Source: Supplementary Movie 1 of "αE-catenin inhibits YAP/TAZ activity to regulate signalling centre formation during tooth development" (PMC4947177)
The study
The authors delete αE-catenin (gene Ctnna1) from the dental epithelium of mouse embryos and test what this does to the tooth germ, including how the epithelium affects the neighbouring mesenchyme.

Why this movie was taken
It is the control in a culture assay. Mesenchymal cells from the first pharyngeal arch of E11 CAG-H2B-EGFP embryos were grown to a near-confluent layer on fibronectin-coated glass. Freshly isolated E12 control dental epithelium was laid on top and left overnight to adhere before confocal imaging. Green is histone 2B-GFP, marking mesenchymal nuclei; the epithelium carries no GFP and is not labelled in the frames. Single panel, 155 frames, scale bar 100 µm. The methods give one image every 4 min for 24 h. The printed clock (0 to 2 min 34 s) advances about 1 s per frame and appears uncalibrated; 155 frames at 4 min would be about 10 h, so the true span is unsure. The colour bar marked Time is not explained.

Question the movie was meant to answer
How do mesenchymal cells move and arrange themselves over time when cultured with control dental epithelium?

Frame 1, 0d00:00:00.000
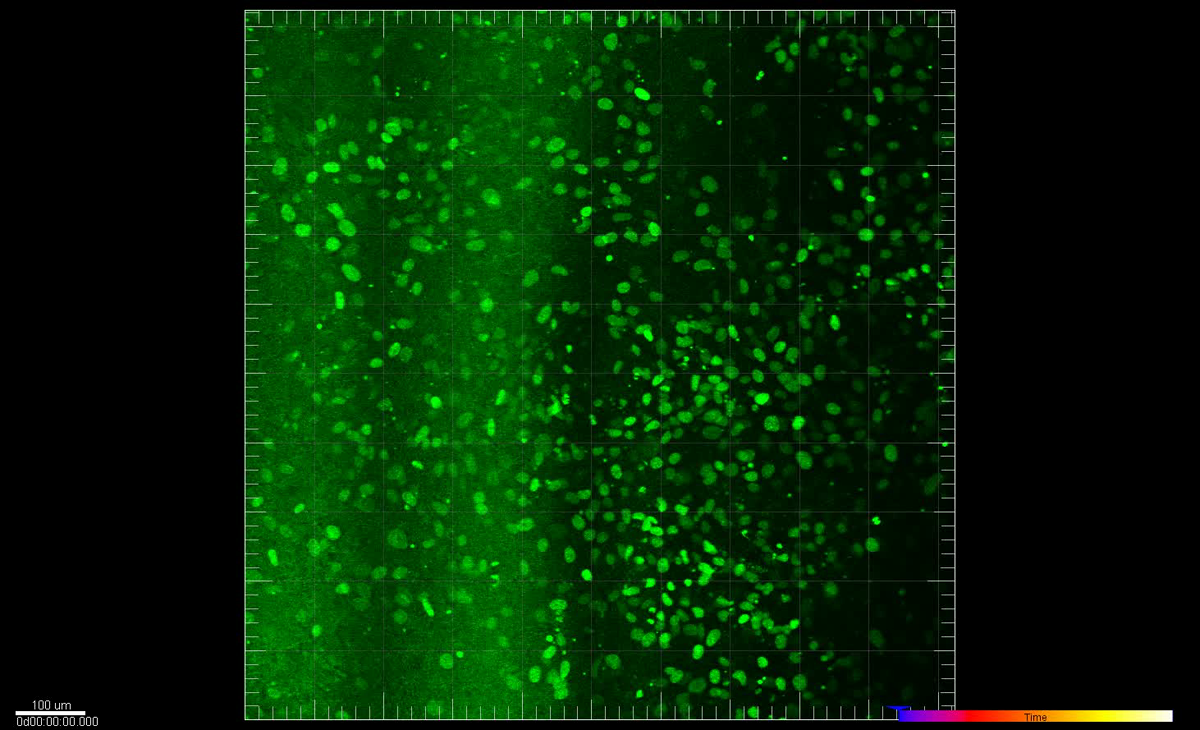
Jaw mesenchyme is being asked to respond to dental epithelium in a simplified, flat version of the early tooth germ. In the embryo, the epithelium thickens and grows inward while the neighbouring neural crest-derived mesenchyme packs into a condensation. Other work implicates epithelial signals in this: FGF8 attracts mesenchymal cells and Semaphorin 3F repels them, so together they can compact the mesenchyme. Here the mesenchymal cells can crawl on fibronectin, and histone 2B-GFP reports the position and chromatin state of each nucleus. The epithelium has intact αE-catenin, which links cadherin junctions to actin, so this control sets the normal response against which the mutant will be judged.

At the start, the mesenchyme is an uneven layer rather than one compact condensation. Most nuclei are smooth ovals, as expected of spread, interphase cells. They crowd together in a broad central-to-lower territory and thin out around it, with a nearly empty patch above. This unevenness may come from plating or from signalling during the overnight adhesion; one frame cannot say which. Small, intense bodies among the nuclei are probably condensed or fragmented chromatin from dying cells, and a few compact bars could be mitotic plates. The epithelium is unlabelled, so its edge cannot be placed; the banded haze is background, not its outline.

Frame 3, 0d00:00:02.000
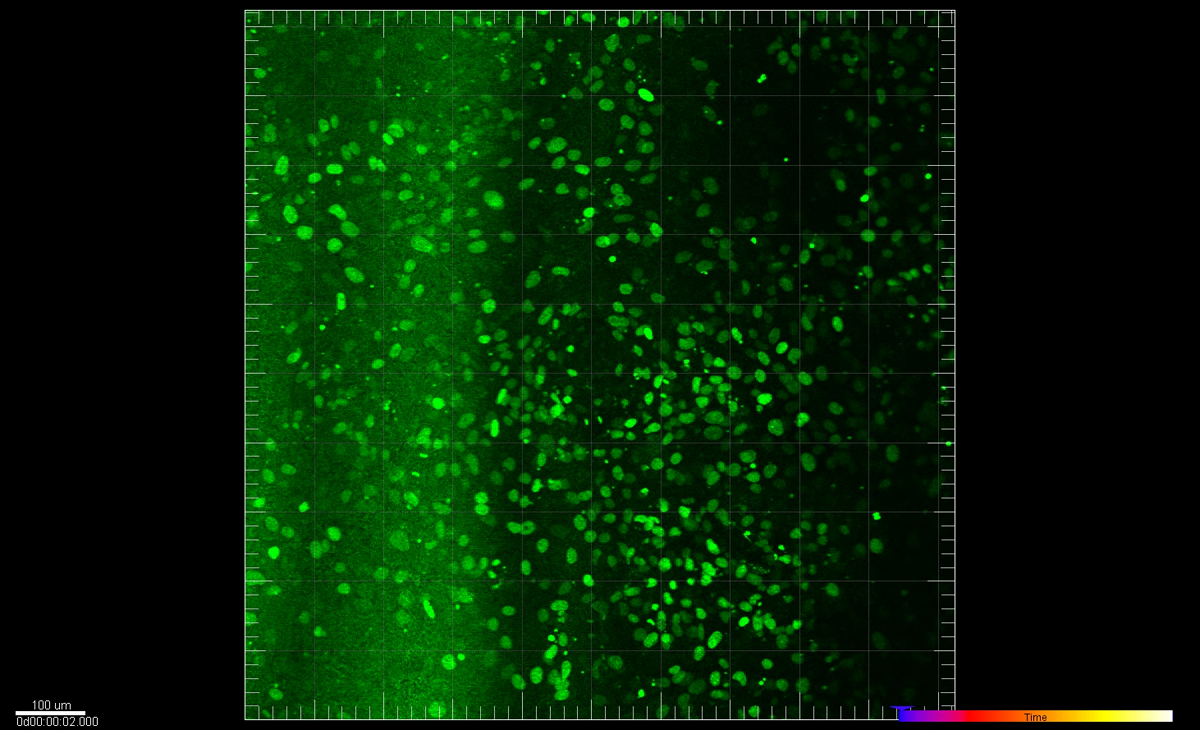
Over this short interval the mesenchyme keeps dividing, but it does not yet rearrange. In the sparser layer beside the crowded territory, one cell passes from metaphase into anaphase: its single compact chromatin bar becomes two parallel bars, which then move farther apart. Loss of cohesion followed by spindle pulling and elongation would produce this change. Such separation normally takes minutes, so it fits the stated 4 min per frame and not the printed seconds. It also supports the earlier suggestion that some compact bars were mitotic plates.

Most other nuclei keep their neighbours and oval shapes, and the small shift they share looks like drift of the field, not directed crawling. The crowded territory has not become visibly denser. About 8 min, if the stated interval applies, is probably too short for condensation to show. The clusters of bright fragments persist, consistent with cells already dying. The retreating haze is background, so better-defined nuclei there are not new arrivals.

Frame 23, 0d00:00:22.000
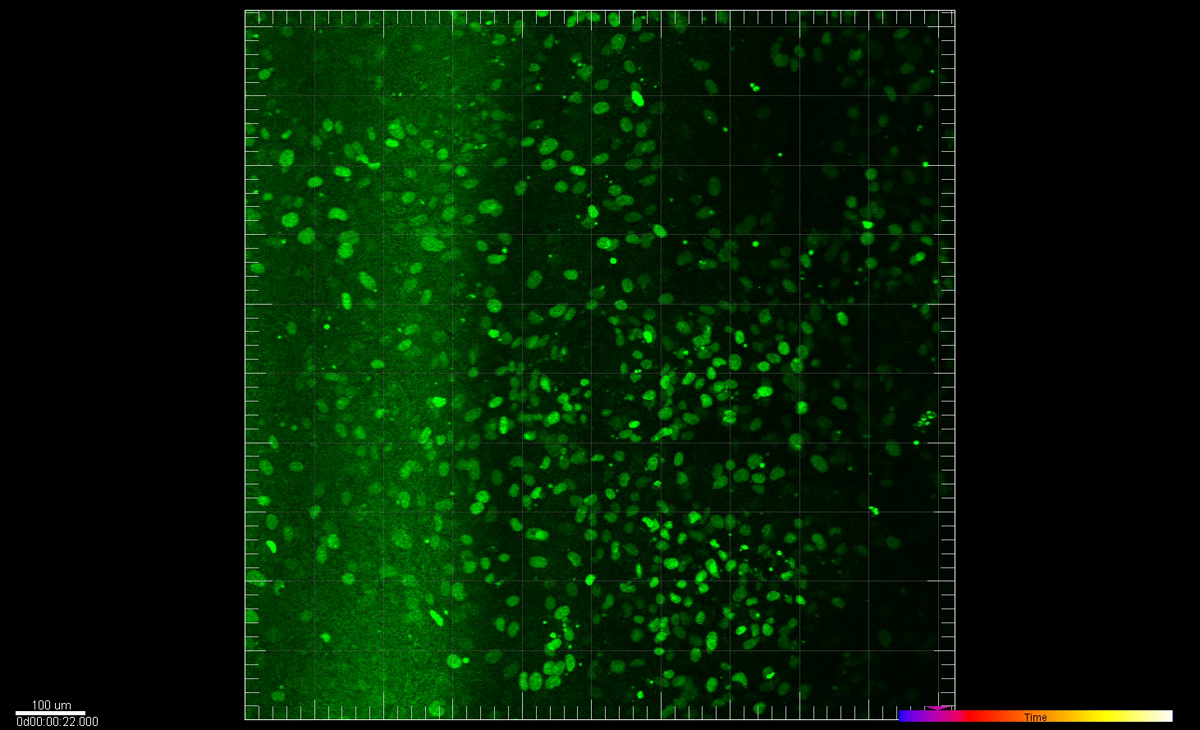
The mesenchymal cells are now crawling, mostly in short individual steps but with a weak local bias, so the layer is remodelled region by region without a single condensation forming. Nuclei typically shift about 8 µm, less than a nuclear diameter. Cells within about 60 µm of one another move alike more often than chance would give, while distant regions head different ways and some cells hold still; this mix argues against drift alone. Over 20 frames, about 80 min at the stated interval, such slow movement fits cells that must keep remaking fibronectin adhesions in a crowded layer. Contact between neighbours or a shared cue could give the local bias.

The crowded territory grows patchier, with a slightly more open strip between its upper and lower groups, and some nuclei below it pack into a short row. Local crawling or cell-cell adhesion could do this; the epithelium's edge is unseen, so attraction toward it cannot be tested.

One oval nucleus in the sparse layer narrows into a bright rod, probably by squeezing or chromatin compaction; it does not divide. A cluster of fragments appears at the far margin, probably apoptotic debris, although it may have drifted in.

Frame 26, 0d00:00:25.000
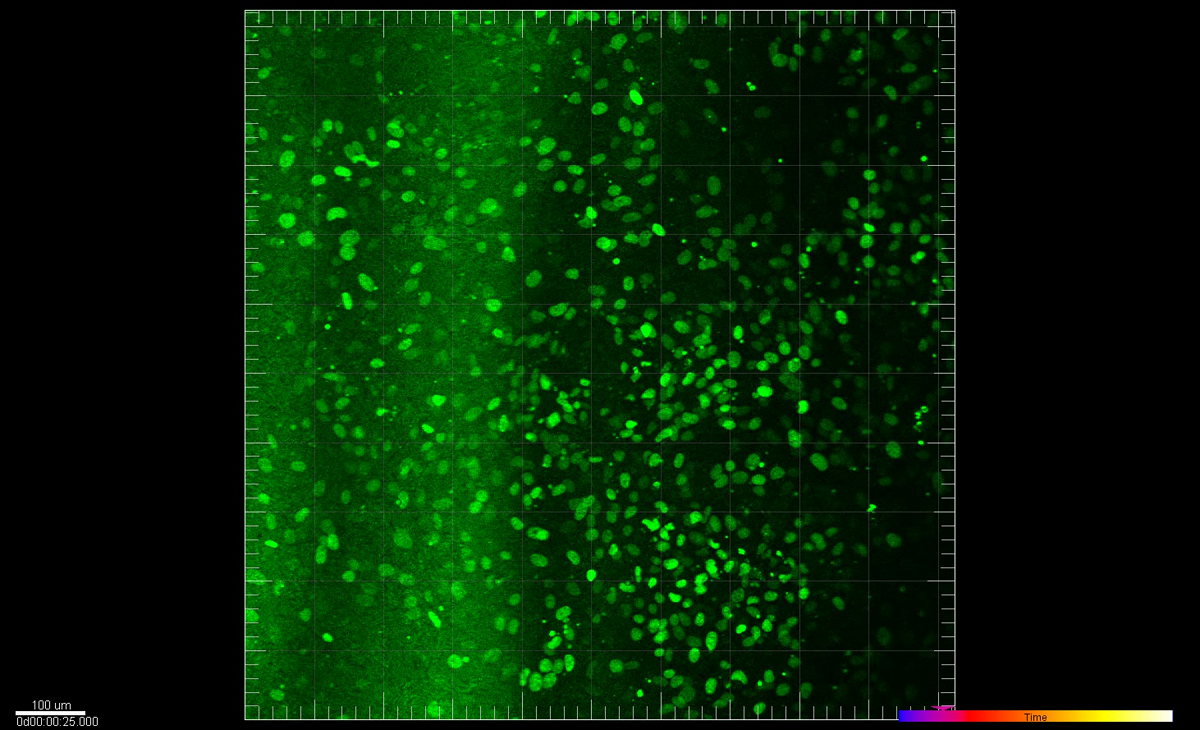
A mesenchymal cell in the sparse layer now appears to enter mitosis, while the wider layer keeps its arrangement. Its oval nucleus first takes on an open, ring-like outline, then shrinks to an irregular bright clump and finally a short compact bar. This order fits chromosomes condensing, being captured by spindle microtubules and gathering toward a metaphase plate. Three frames, about 12 min at the stated interval, suit that pace. Without a visible separation, shrinkage of a dying nucleus remains possible, though the ring stage favours mitosis.

Farther out, a separate slender nucleus turns from steep to nearly level without splitting. It narrowed gradually from a larger oval over the preceding interval, with no ring or clump stage, so a squeezed or turning cell is more likely than a rotating metaphase plate. The bright rod noted earlier still has not divided.

Most nuclei keep their neighbours, and the crowded groups do not visibly tighten, as expected if crawling reshapes this layer over hours. Brighter nuclei at the far side may reflect focus or illumination, so they do not show recruitment.

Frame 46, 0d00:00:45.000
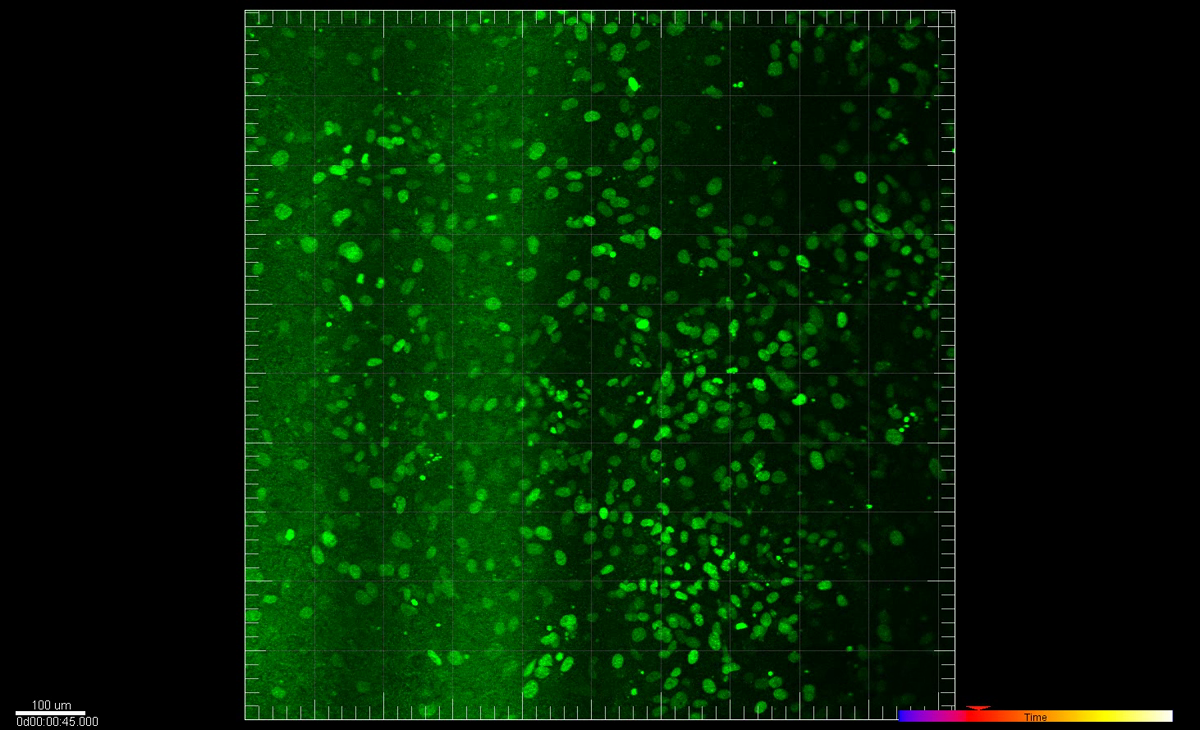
Cell division, death and crawling are remaking this mesenchymal layer together, still without one compact condensation. In the sparse layer, the cell that had just gathered its chromatin into a bar separates it into two bars within about 8 min, which then move apart; this confirms that it was in metaphase. Later, another nucleus takes on a ring form and then resolves into separated chromatin bars that round up as two small nuclei. This fits a prometaphase or metaphase plate seen end-on, followed by anaphase and chromatin decondensation.

Farther down the sparse layer, a fresh cluster of small bright fragments appears among intact nuclei: an oval nucleus collapses and breaks up within about 16 min, most likely in apoptosis. Some cells are therefore lost as others are added.

The bright rod noted earlier travels roughly 50 µm without dividing, then becomes shorter and more oval, while a neighbouring nucleus barely moves. This favours temporary squeezing of a migrating cell over mitotic compaction. The upper and lower crowded groups remain separate, so neither local crawling nor proliferation has yet closed the strip between them.

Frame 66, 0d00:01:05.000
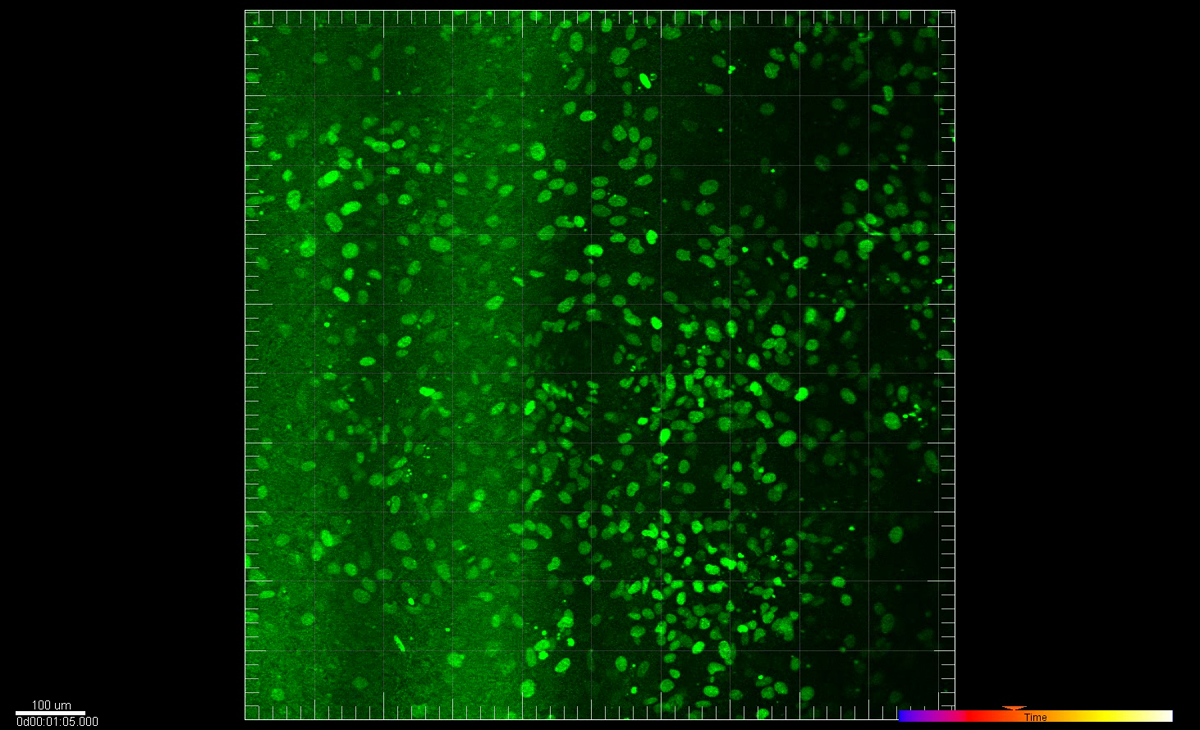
The mesenchyme keeps crawling and may be packing a little more tightly within its two crowded groups, but these have not merged. Scattered nuclei along the upper edge of the lower group are fewer or closer in, while the strip between the groups stays sparse. Cell-cell adhesion or epithelial attraction could hold cells locally; brightness also varies, so this tightening remains tentative.

In the sparse layer, a bright oval nucleus, probably the rod described earlier, moves about another 50 µm and narrows again, while its neighbour hardly shifts. Such repeated shape change without division further supports squeezing during migration.

The recently fragmented nucleus spreads from a tight cluster into scattered specks over roughly 80 min at the stated interval, as expected when apoptotic bodies separate; neighbouring cells may be carrying or engulfing them. Near the border with the crowded territory, two short, parallel chromatin bars appear, probably sister chromosomes in anaphase or telophase, so proliferation continues alongside loss.

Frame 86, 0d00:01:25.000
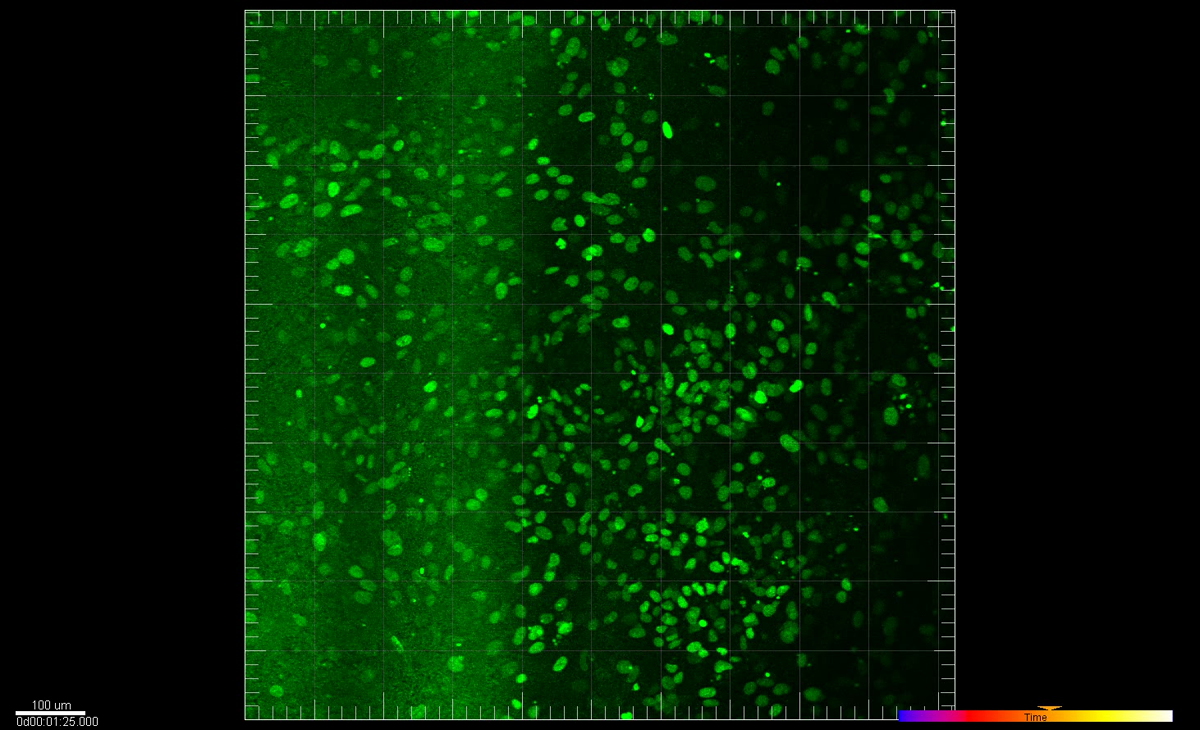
The mesenchyme is still reorganising at short range, but cells at the far side of the strip between the crowded groups now shift together. The few nuclei that can be followed there move about 12 µm on average toward the upper group, and several settle into a loose arc along its lower edge. Such shared movement could follow an epithelial cue or contact between neighbours; the unseen epithelium leaves this untested. Inside the lower group, nuclei form a short, curved row in which several lie side by side, as adhering or crowded cells would pack. The groups stay separate, so the tightening suggested earlier has not clearly advanced.

Some cells move much farther. Beside the nearly empty patch above, a bright, elongated nucleus travels roughly 75 µm toward the crowded territory, slowly at first and then faster, while nearby nuclei shift much less. With fewer neighbours, this cell probably crawls more freely on fibronectin; a single track does not show attraction.

The scattered apoptotic specks in the sparse layer become fewer and fainter, consistent with engulfment by neighbouring cells, although loss of focus could contribute. The rod-shaped nucleus that travelled earlier stays within about 10 µm and dims, so chromatin breakdown or loss of focus now competes with simple squeezing.

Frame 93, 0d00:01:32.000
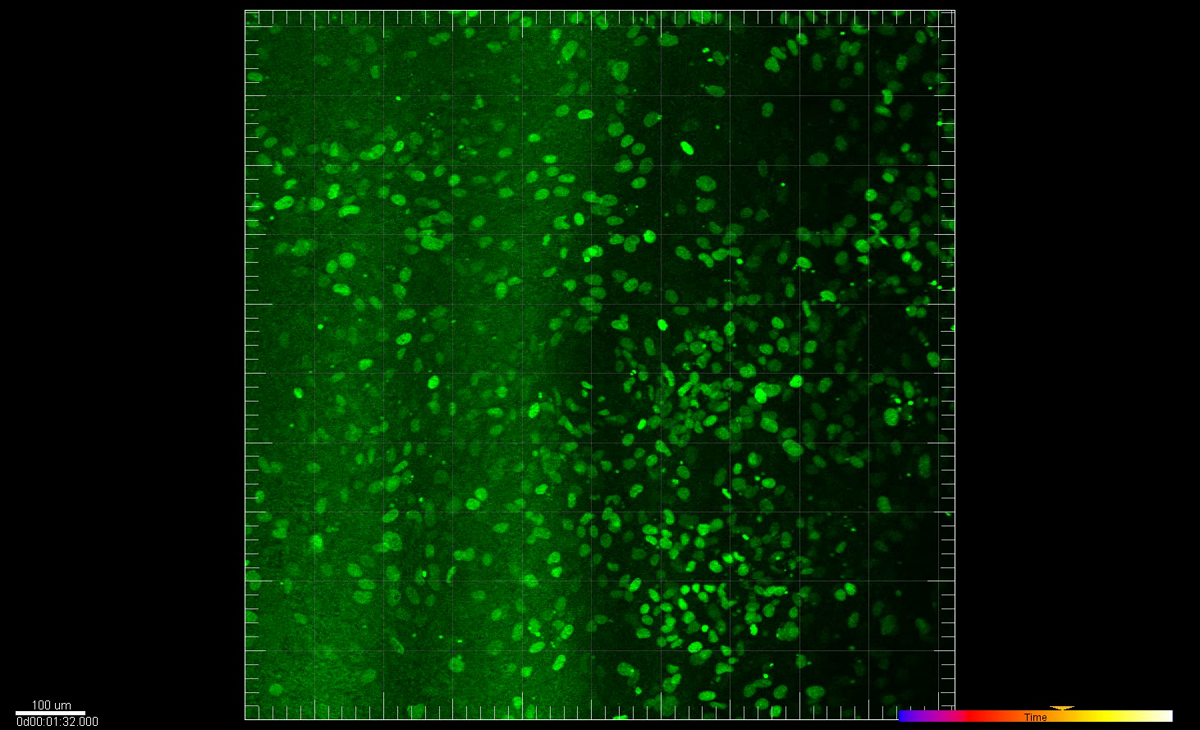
The mesenchymal layer stays in a slow, local phase of rearrangement, while one cell with open space around it migrates much faster. The elongated nucleus beside the nearly empty patch moves roughly 40 µm further toward the crowded territory and turns along its path, then advances little at the end. Most neighbours move much less. At the stated interval this is over 1 µm/min, plausible for a cell crawling freely on fibronectin. Its direction has persisted, but internal polarity could sustain that without an epithelial attractant.

In the lower crowded group, the curved row of nuclei becomes less continuous as its members shift slightly apart. Such packing may therefore be temporary, with cells exchanging contacts and not locking into a condensate. The strip between the groups remains open.

In the sparse layer, a slender, bright chromatin bar becomes distinct but does not separate; it may be a metaphase plate seen edge-on or a squeezed nucleus. The spreading haze is background, so nuclei lost within it have not necessarily left.

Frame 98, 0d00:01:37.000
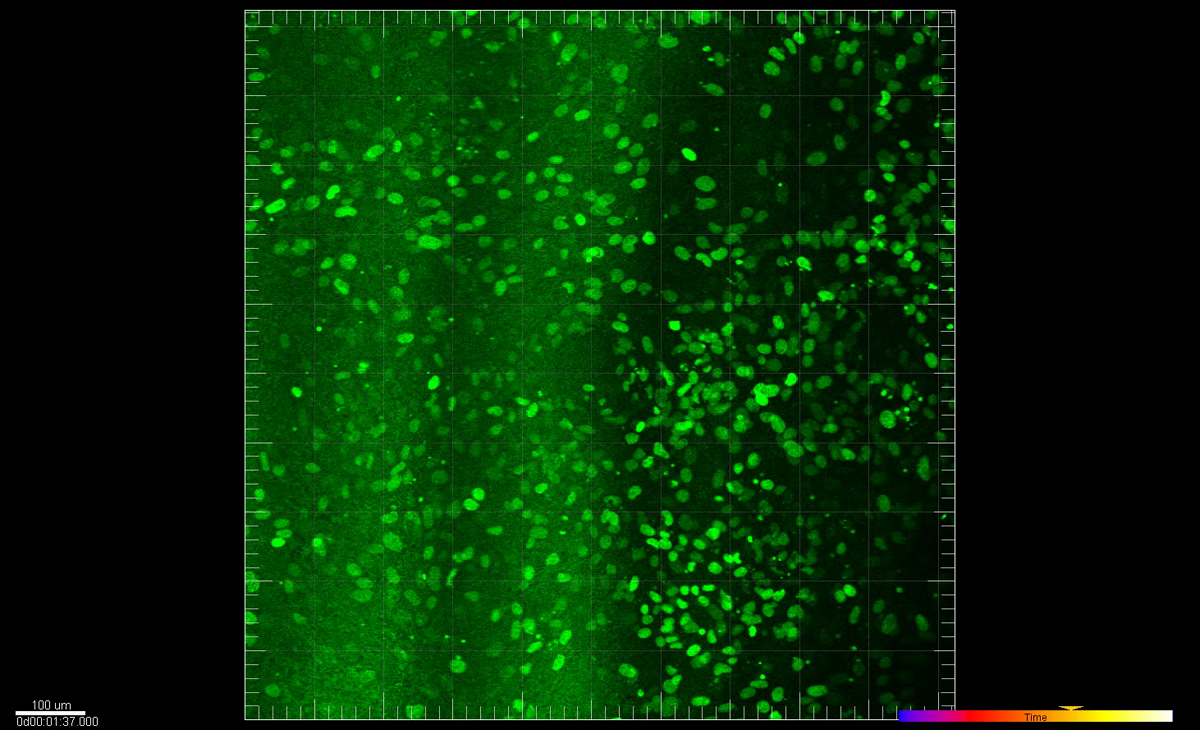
The fast-migrating mesenchymal cell now slows almost to a halt, although open space still surrounds it. Its elongated nucleus advances only about 10 µm, after roughly 40 µm in the preceding interval. Cells crawling on fibronectin commonly alternate runs with pauses while they rebuild protrusions and adhesions, so this fits intermittent, self-driven motility better than a constant pull from epithelium, though neither is excluded.

At the top of the upper crowded group, another bright nucleus shifts about 15 µm farther over the group in roughly 20 min at the stated interval. Its neighbours move less, so individual cells are still exchanging positions.

The strip between the groups stays open, and the arc of nuclei along its far upper edge becomes more distinct. Nuclei across much of the field brighten together late on; this points to focus or illumination, so the clearer arc may not mean new arrivals, nor the brightness widespread chromatin condensation. No wider compaction is evident. In the sparse layer, the rod-shaped nucleus that travelled earlier fades, as degrading chromatin or a nucleus leaving the focal plane would.

